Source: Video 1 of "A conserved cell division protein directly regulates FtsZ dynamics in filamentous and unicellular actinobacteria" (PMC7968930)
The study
The authors investigate cell division in the filamentous bacterium Streptomyces venezuelae, which grows as hyphae and can form spores. It has two kinds of division, vegetative cross-walls and sporulation septa; both need FtsZ, the tubulin-like protein that forms the Z-ring. They compare wild type with a mutant lacking another protein, SepH, by live imaging.

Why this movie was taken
It is the wild-type reference (strain SS12, SepH present). The cells carry an extra copy of ftsZ fused to the yellow fluorescent protein YPet, under the native ftsZ promoter. Left panel: FtsZ-YPet fluorescence (yellow), reporting where FtsZ is. Right panel: DIC image of the same field, showing hyphal shape. Spores were germinated in a microfluidic plate at 30°C under constant medium flow, first in fresh MYM medium for 3 h, then in spent MYM. Images were taken every 10 min; the printed clock runs from 0 to 1030 min. Scale bar 10 µm.

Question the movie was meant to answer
Where is FtsZ-YPet in wild-type hyphae, and how do its distribution and the hyphae change over time?

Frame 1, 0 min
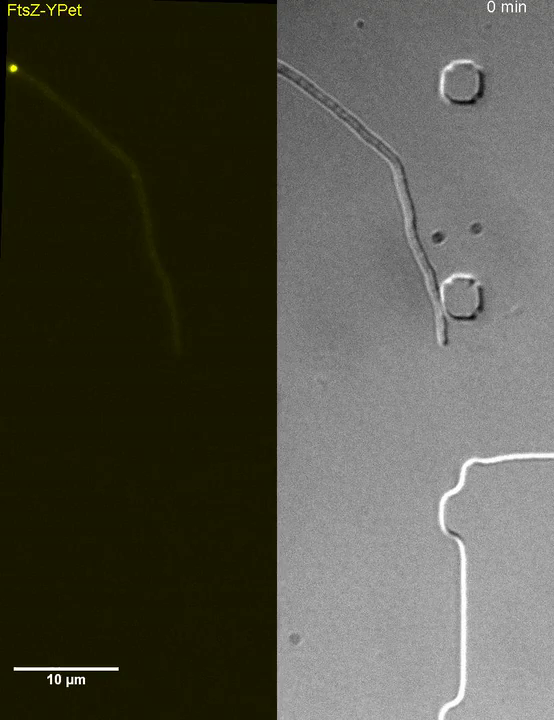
A *Streptomyces venezuelae* hypha grows as a multigenomic filament that lengthens at its tip, where in this genus DivIVA-based polar complexes direct new wall synthesis. Growth therefore does not depend on division. FtsZ instead polymerises into rings that serve two purposes: widely spaced vegetative cross-walls, which compartmentalise the filament without separating the cells, and, later, ladders of many near-synchronous rings that guide sporulation septa and cut a hypha into spores. SepH is known to bind FtsZ and promote its assembly; because it is present here, this movie sets the normal pattern for comparison with the mutant. The shift to spent medium should favour sporulation.

At this point the hypha is in the vegetative state. DIC shows a smooth, unconstricted filament, with about 30 µm in view and its free end beside a chamber pillar. FtsZ-YPet is weak and spread along the whole length, as expected for mostly unassembled FtsZ or short polymers in the cytoplasm. One intense focus lies far behind the tip, at the edge of the field, and is probably a Z-ring at a cross-wall site, although a single frame cannot show whether a septum is forming there. A much fainter spot at the bend may be a small FtsZ assembly. No ladder is present.

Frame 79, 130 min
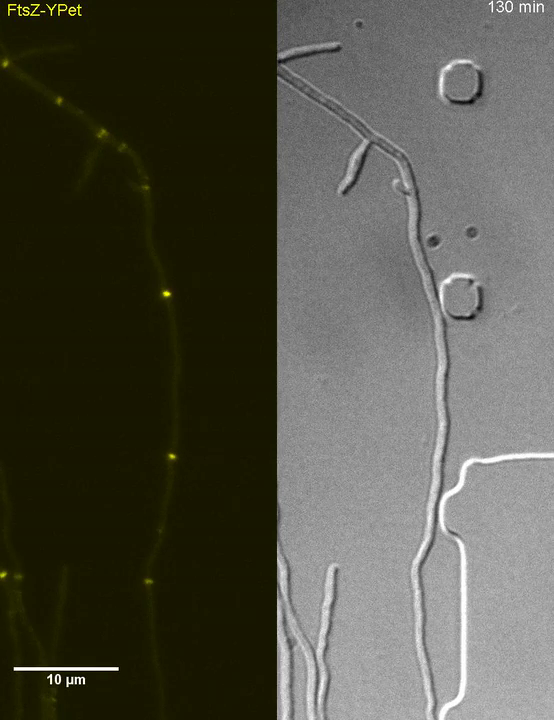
The hypha is still growing vegetatively, while FtsZ repeatedly assembles at scattered sites behind the tip. The tip advanced about 34 µm in the first hour, then left the field with only diffuse FtsZ-YPet behind it. The faint spot at the bend proved transient: by 20 min a bright ring had formed about 1–1.5 µm nearer the tip, so short-lived FtsZ clusters do not all mature in place. That ring held through 110 min and had dimmed by more than half at 130 min without vanishing. DIC shows a small notch in the wall at this site from about 40 min, which fits a cross-wall, although no septum is resolved. The dimming could mean partial ring disassembly as a septum closes, or simply turnover.

New foci appeared by 80 min both upstream and in the distal stretch, the latter some 50 min after the tip had passed that point. Two more bright ones followed by 130 min, leaving distal gaps of roughly 10–16 µm, far from a sporulation ladder. The hypha shows no constrictions.

Lateral branches show that new growth poles have been established in older wall. One budded upstream of the bend at about 70 min, with only passing FtsZ patches nearby, and a ring settled at its base after 110 min; another emerged right at the dimming bend ring at 120–130 min. Other hyphae have grown into the field.

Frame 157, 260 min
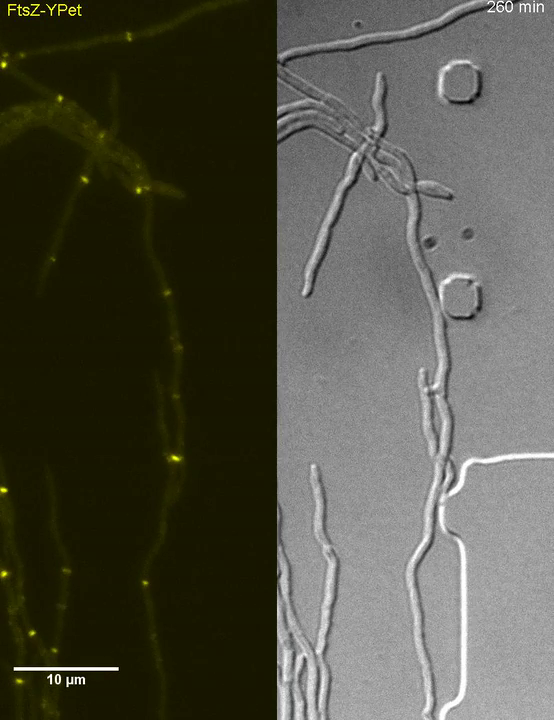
The mycelium is filling out by branching and by hyphae arriving from outside the field, while most of it stays vegetative. From about 180 min a bundle of hyphae grows in alongside the original filament; the tip of one can be followed past the first side branch and along the filament until it emerges beyond the bend by 250 min. FtsZ-YPet haze in this bundle climbs steadily from 200 to 260 min and is turning patchy, while the original filament stays flat. Overlap of hyphae adds to the haze, but the free stretch beyond the bend is also brighter, so these hyphae are probably accumulating FtsZ. In this species dispersed FtsZ-YPet is known to rise about 40 min before sporogenic hyphae stop growing (PMC4852455), so this may be the first sign of development.

Several branches arise right beside FtsZ sites: one emerged by 150 min next to a persistent ring and has grown back along its parent by about 8 µm, and a small bud now sits by another, fading ring. Known Streptomyces branching depends on new DivIVA foci, so ring and branch may share a preferred site without FtsZ causing the branch.

Ring formation is visible in the older side branch: patchy FtsZ-YPet near its base at 190–210 min resolved into a transverse band by 220 min, probably by condensation of short filaments. Lifetimes differ. One upstream assembly compacted brightly at 170 min, then dimmed, while two distal rings lasted the whole interval.

The ring at the bend brightened again at the same place by 140–150 min, which argues against its complete disassembly. There are still no ladders or constrictions.

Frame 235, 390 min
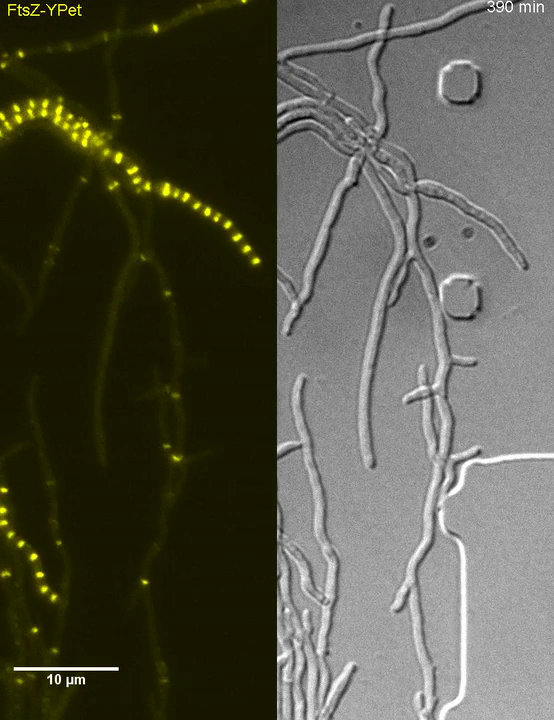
Some hyphae have switched from vegetative growth to sporulation, assembling ladders of FtsZ rings within about an hour. Bands appeared first in the bundle, at 270–280 min. In the bundle hypha that runs on past the bend, patchy FtsZ-YPet at 280 min became irregular bands by 300 min, then regular rings about 1.2–1.4 µm apart by 340 min, consistent with short filaments coalescing nearly together along its free stretch. Its tip had been advancing at about 14 µm/h, slowed after 300 min and stopped around 320 min, so extension ended as the ladder formed, as reported before for sporogenic hyphae of this species (PMC4852455).

The rise in signal points to more FtsZ: during *Streptomyces* development WhiA directly activates *ftsZ* (PMC3781837).

By 360–390 min the bands are brighter and more compact, suggesting septa closing inward, although DIC shows no clear constrictions yet. A second ladder formed near the lower bundle over the same period, while neighbouring hyphae kept growing and branching with sparse rings, so commitment is made hypha by hypha despite shared medium.

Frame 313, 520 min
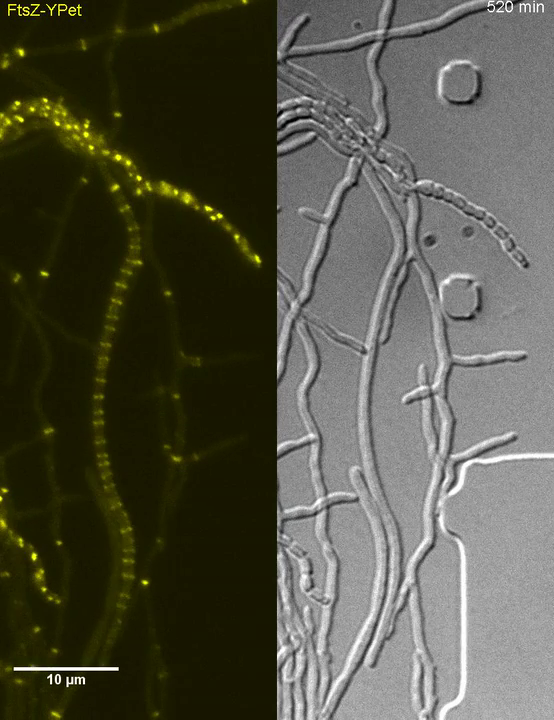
The first sporulating hyphae have moved from ring assembly to division, while a neighbour has just built its own ladder. In the hypha that runs past the bend, ladder regularity broke down from about 430–450 min, starting nearer the bend and reaching the tip last. FtsZ-YPet spread into the compartments, leaving irregular foci, as DIC constrictions appeared and deepened into a chain of prespores by 480–520 min. This fits rings disassembling as septa finish closing, with FtsZ released into each compartment, and supports my earlier inference of inward closure. The lower ladder has also become a segmented chain.

The long neighbouring hypha, which emerged below the crossing at about 260 min, still lengthened by about 20 µm overall. Its diffuse FtsZ-YPet haze rose first, then bands formed near its base at 440–470 min. By 500 min they lined most of the hypha, and by 520 min they were regular, mostly 1–1.4 µm apart, except in the last few micrometres behind the tip. Assembly thus ran roughly base to tip, about 160 min behind the first ladder. It shows no constrictions yet. Another hypha has grown in from below and slid past its tip, with only diffuse FtsZ-YPet.

Thinner hyphae remain vegetative, branching with sparse rings.

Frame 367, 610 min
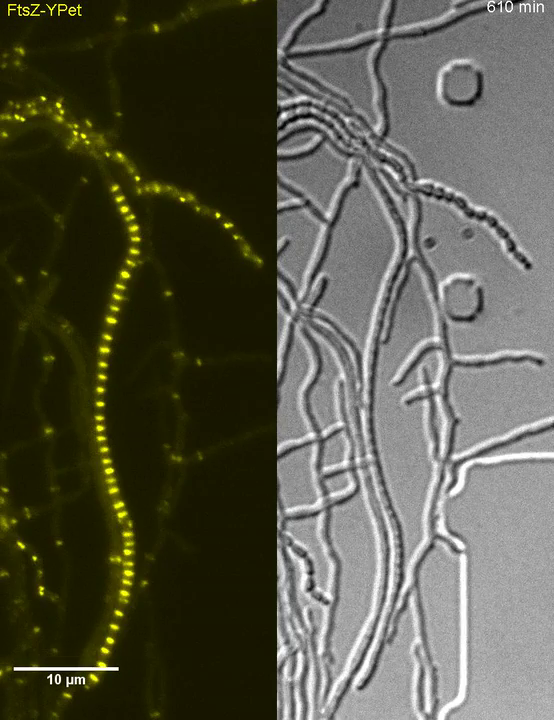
The long neighbouring hypha has moved from ring assembly to probable septal constriction, repeating the first hypha's sequence. Its ladder reached the tip by about 540–560 min, after roughly 2 µm more extension, so growth again stopped as division took over. Broad, faint FtsZ-YPet bands, some brighter at both edges as expected of a ring seen side-on, became solid, intense bars, especially between 560 and 580 min. Total signal along the hypha roughly tripled from 520 to 610 min, and the gaps between rings did not darken, so the rings probably grew mainly on newly made FtsZ rather than by draining a fixed pool; glow from the bright bars could hide a modest drain. Once the ladder was complete, spacing held at about 1.1 µm, so sites were set before closure. DIC shows faint segmentation but no deep constrictions; defocus at 600–610 min limits that reading.

In the older chains, prespores rounded while FtsZ-YPet foci dimmed, consistent with disassembly and perhaps protein turnover or bleaching.

Diffuse FtsZ-YPet is rising in hyphae alongside the ladder, and one shows a new band by 610 min, possibly the next to commit. Thinner hyphae keep extending and branching with sparse rings.

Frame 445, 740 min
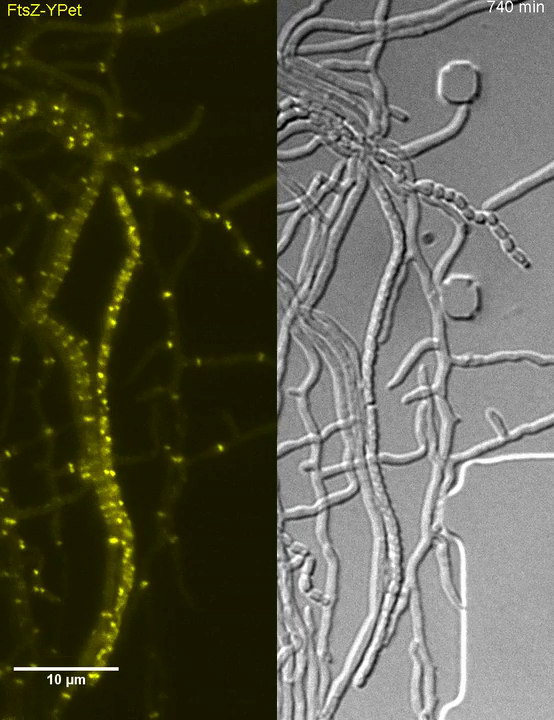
The long hypha has passed from constricting rings to ring disassembly and visible division. Its ladder stayed sharp through 650 min, then lost order quickly: by 670 min FtsZ-YPet haze filled the gaps between rings, and by 690–740 min irregular foci remained in bright compartments. DIC segmentation sharpened over the same period, and a break opened midway by about 690 min, perhaps at a completed septum or older cross-wall. As in the first hypha, rings are probably released as septa close. Here the ladder lasted about 140–150 min after becoming regular, versus roughly 100 min there.

The neighbours flagged at 610 min have now committed: their diffuse FtsZ-YPet rose by 670–690 min, then resolved into faint, close-set bands by 720–740 min, supporting protein accumulation before ring assembly.

The oldest chain's prespores are rounder and more deeply separated, though some foci persist, so FtsZ clearance is slow. Meanwhile new tips keep extending and branching, including one that emerged from the crowded crossing near the bend at about 700–710 min, its base hidden, and is lengthening rapidly with diffuse FtsZ-YPet but no ladder.

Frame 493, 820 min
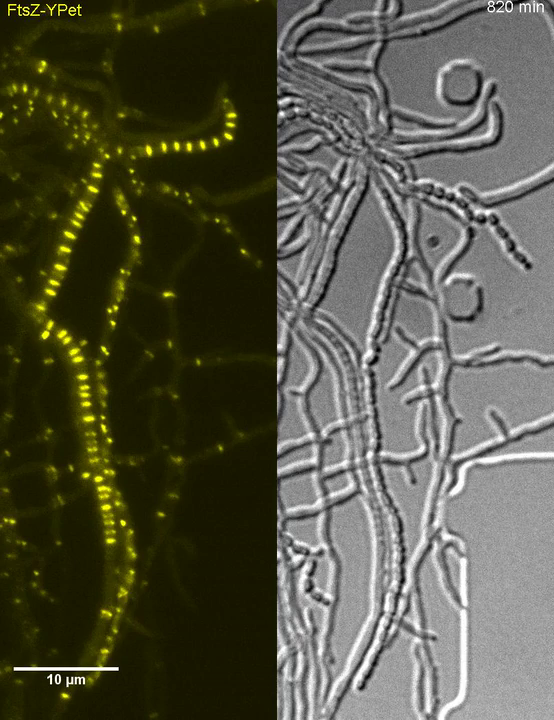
A third wave of hyphae has assembled sporulation ladders, and their rings are now condensing. In the committed neighbours, faint FtsZ-YPet bands persisted in strong haze through about 780 min, then sharpened by 800 min into intense bars by 820 min. Band brightness about doubled while the gaps stayed nearly constant, so contrast rose because the rings gained FtsZ, probably including newly made protein, rather than because the haze was emptied. The rings may also be starting to narrow, although DIC shows no deep constrictions yet.

The branch beside the upper pillar, only diffuse at 740 min, showed bands at 750 min behind its tip and a nearly complete ladder by 780 min, about 1.3 µm apart. Its tip grew roughly 5 µm while the first bands were forming, then largely stopped, so growth overlaps early assembly and ceases as the ladder matures. It later uncurled, perhaps pushed by a hypha growing alongside.

The long hypha is now a beaded prespore chain with fewer, dimmer foci, supporting post-septation ring disassembly. Thinner vegetative hyphae still branch and keep sparse cross-wall-type rings.

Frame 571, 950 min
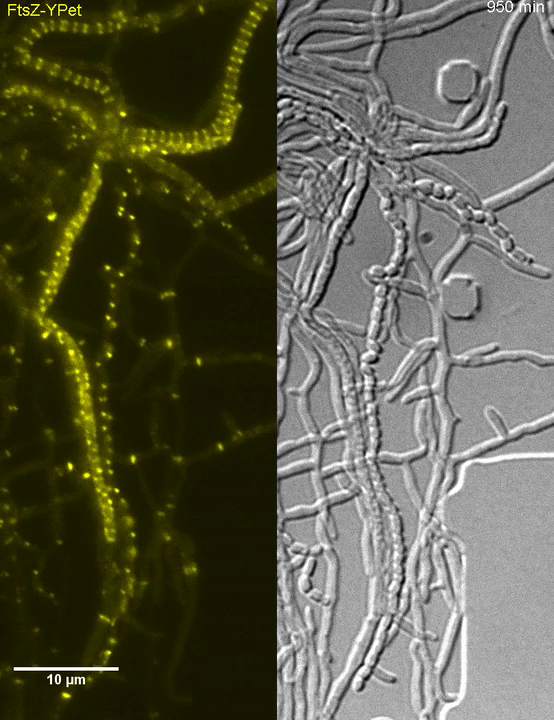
The third-wave hyphae are now dismantling their division rings, while another wave builds ladders beside them. In the central bundle and the upper-pillar branch, FtsZ-YPet bars stayed sharp through about 860 min. Haze then filled the gaps by 880-900 min, later toward the bundle's lower end, leaving irregular foci in bright compartments by 950 min. The branch outline is now faintly scalloped, so rings are again probably released as septa finish closing.

The hypha alongside that branch grew past the pillar and out of view by 860 min. Its diffuse FtsZ-YPet then rose, became patchy around 900-920 min and resolved into a ladder by 950 min. Its close-set bands are brighter at both edges, indicating rings not yet closed. An upper-left hypha also formed a ladder, and faint bands are appearing in one near the oldest chain.

The long chain buckled and its prespores rounded; haze has largely gone, but discrete foci remain, perhaps FtsZ remnants at spore poles. Vegetative hyphae keep branching, and one cross-wall-type ring persisted throughout.

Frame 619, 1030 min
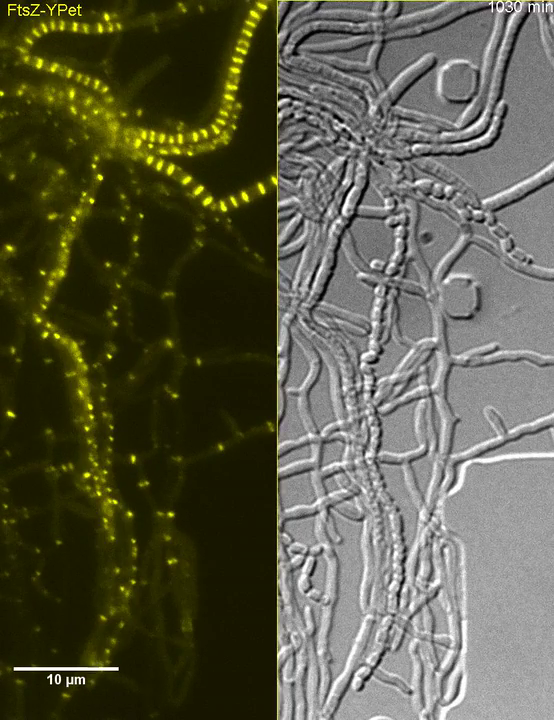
The newest wave is condensing its Z-rings while the third wave finishes division. In the hypha past the upper pillar and the one upper left, FtsZ-YPet bands with bright edges fill into solid bars by about 970–990 min and are intense by 1030 min. The hypha beside the oldest chain follows: faint bands persist until 980–990 min, then sharpen into bars about 1.3–1.5 µm apart by 1010–1030 min. Spacing holds and the gaps do not darken while the bands double or triple in brightness, so established rings probably recruit newly made FtsZ as well as existing protein, perhaps starting to narrow. DIC now hints at cross-striations in the upper-left hypha, but no clear constrictions in the hypha beside the oldest chain.

In the third-wave bundle and upper-pillar branch, haze fades to leave scattered foci as segmentation deepens, supporting ring release after septation. Foci in the older chains still persist.

A new hypha with only faint, diffuse FtsZ-YPet emerges at the crossing and grows to roughly 7 µm, and sparse rings remain in thin hyphae. Even at the end, vegetative growth and asynchronous sporulation coexist, with each committed hypha followed to completion passing through haze, ladder, condensation and disassembly.

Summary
*Streptomyces venezuelae* grows by tip extension and branching, so FtsZ can serve two kinds of division at different times. From 0 to about 200 min, hyphae lengthened and branched with weak, diffuse FtsZ-YPet and sparse rings typical of cross-wall sites. From about 200–260 min the haze rose in a bundle of newly arrived hyphae, and from about 270 min individual hyphae switched to sporulation: patches became irregular bands, and these resolved into ladders of rings roughly 1–1.5 µm apart. Tip growth stopped as ladders matured. Rings then brightened two- to threefold while their spacing held and the gaps did not darken, so they probably grew largely on newly made FtsZ, and perhaps narrowed. After roughly 100–150 min, order broke down, haze filled the compartments, and DIC showed constrictions deepening into prespore chains, as expected if rings disassemble when septa close.

The first hypha, which ran along the original filament and out past the bend, had a ladder by 340 min and was a prespore chain by 520 min. The long neighbouring hypha followed about 160 min later, with further waves by 780–820 and 950–1030 min. Thin vegetative hyphae kept branching throughout.

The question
In wild-type hyphae, FtsZ-YPet is first diffuse with isolated foci (0 and 130 min), then forms regular ladders along whole sporulating hyphae (610 min), and finally becomes irregular foci in segmented chains (the long hypha at 820 and 1030 min). Hyphae change from smooth, extending filaments to beaded prespore chains.

The movie answers clearly where FtsZ is and how its distribution and hyphal shape change. It only partly shows division itself: no membrane or wall marker reveals when septa close, and ring diameter is barely resolved. Without the mutant, it cannot show what SepH contributes.

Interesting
1. Several branches emerged beside FtsZ foci, including right at the bend ring at 120–130 min and by a persistent ring at 150 min. The first branch, however, budded at about 70 min, before a ring settled at its base after 110 min. Cross-walls and new growth poles may share sites, or septa may favour some branches. I am moderately sure of the association and unsure of the cause. Test: image DivIVA with FtsZ, and compare branch positions in an *ftsZ* mutant.

2. Neighbouring hyphae committed hours apart in the same medium. Hyphal width does not clearly predict which: the diffuse signal is about 0.65–0.9 µm across in hyphae before or during ladder assembly and about 0.6–0.9 µm in vegetative ones. Commitment may instead depend on age, compartment history or regulator level. I am confident of the asynchrony. Test: follow a WhiA/WhiB-dependent reporter in single hyphae together with their age.

3. Some cross-wall-type foci lasted for hours: the one beside the middle pillar stayed at the same place from about 130 to 1030 min and was about twice as bright between 650 and 870 min, whereas ladders lost order within 100–150 min. Vegetative rings may be stabilised, or FtsZ may repeatedly reassemble there. I am sure of the persistence. Test: FRAP with a membrane stain, imaged more often.

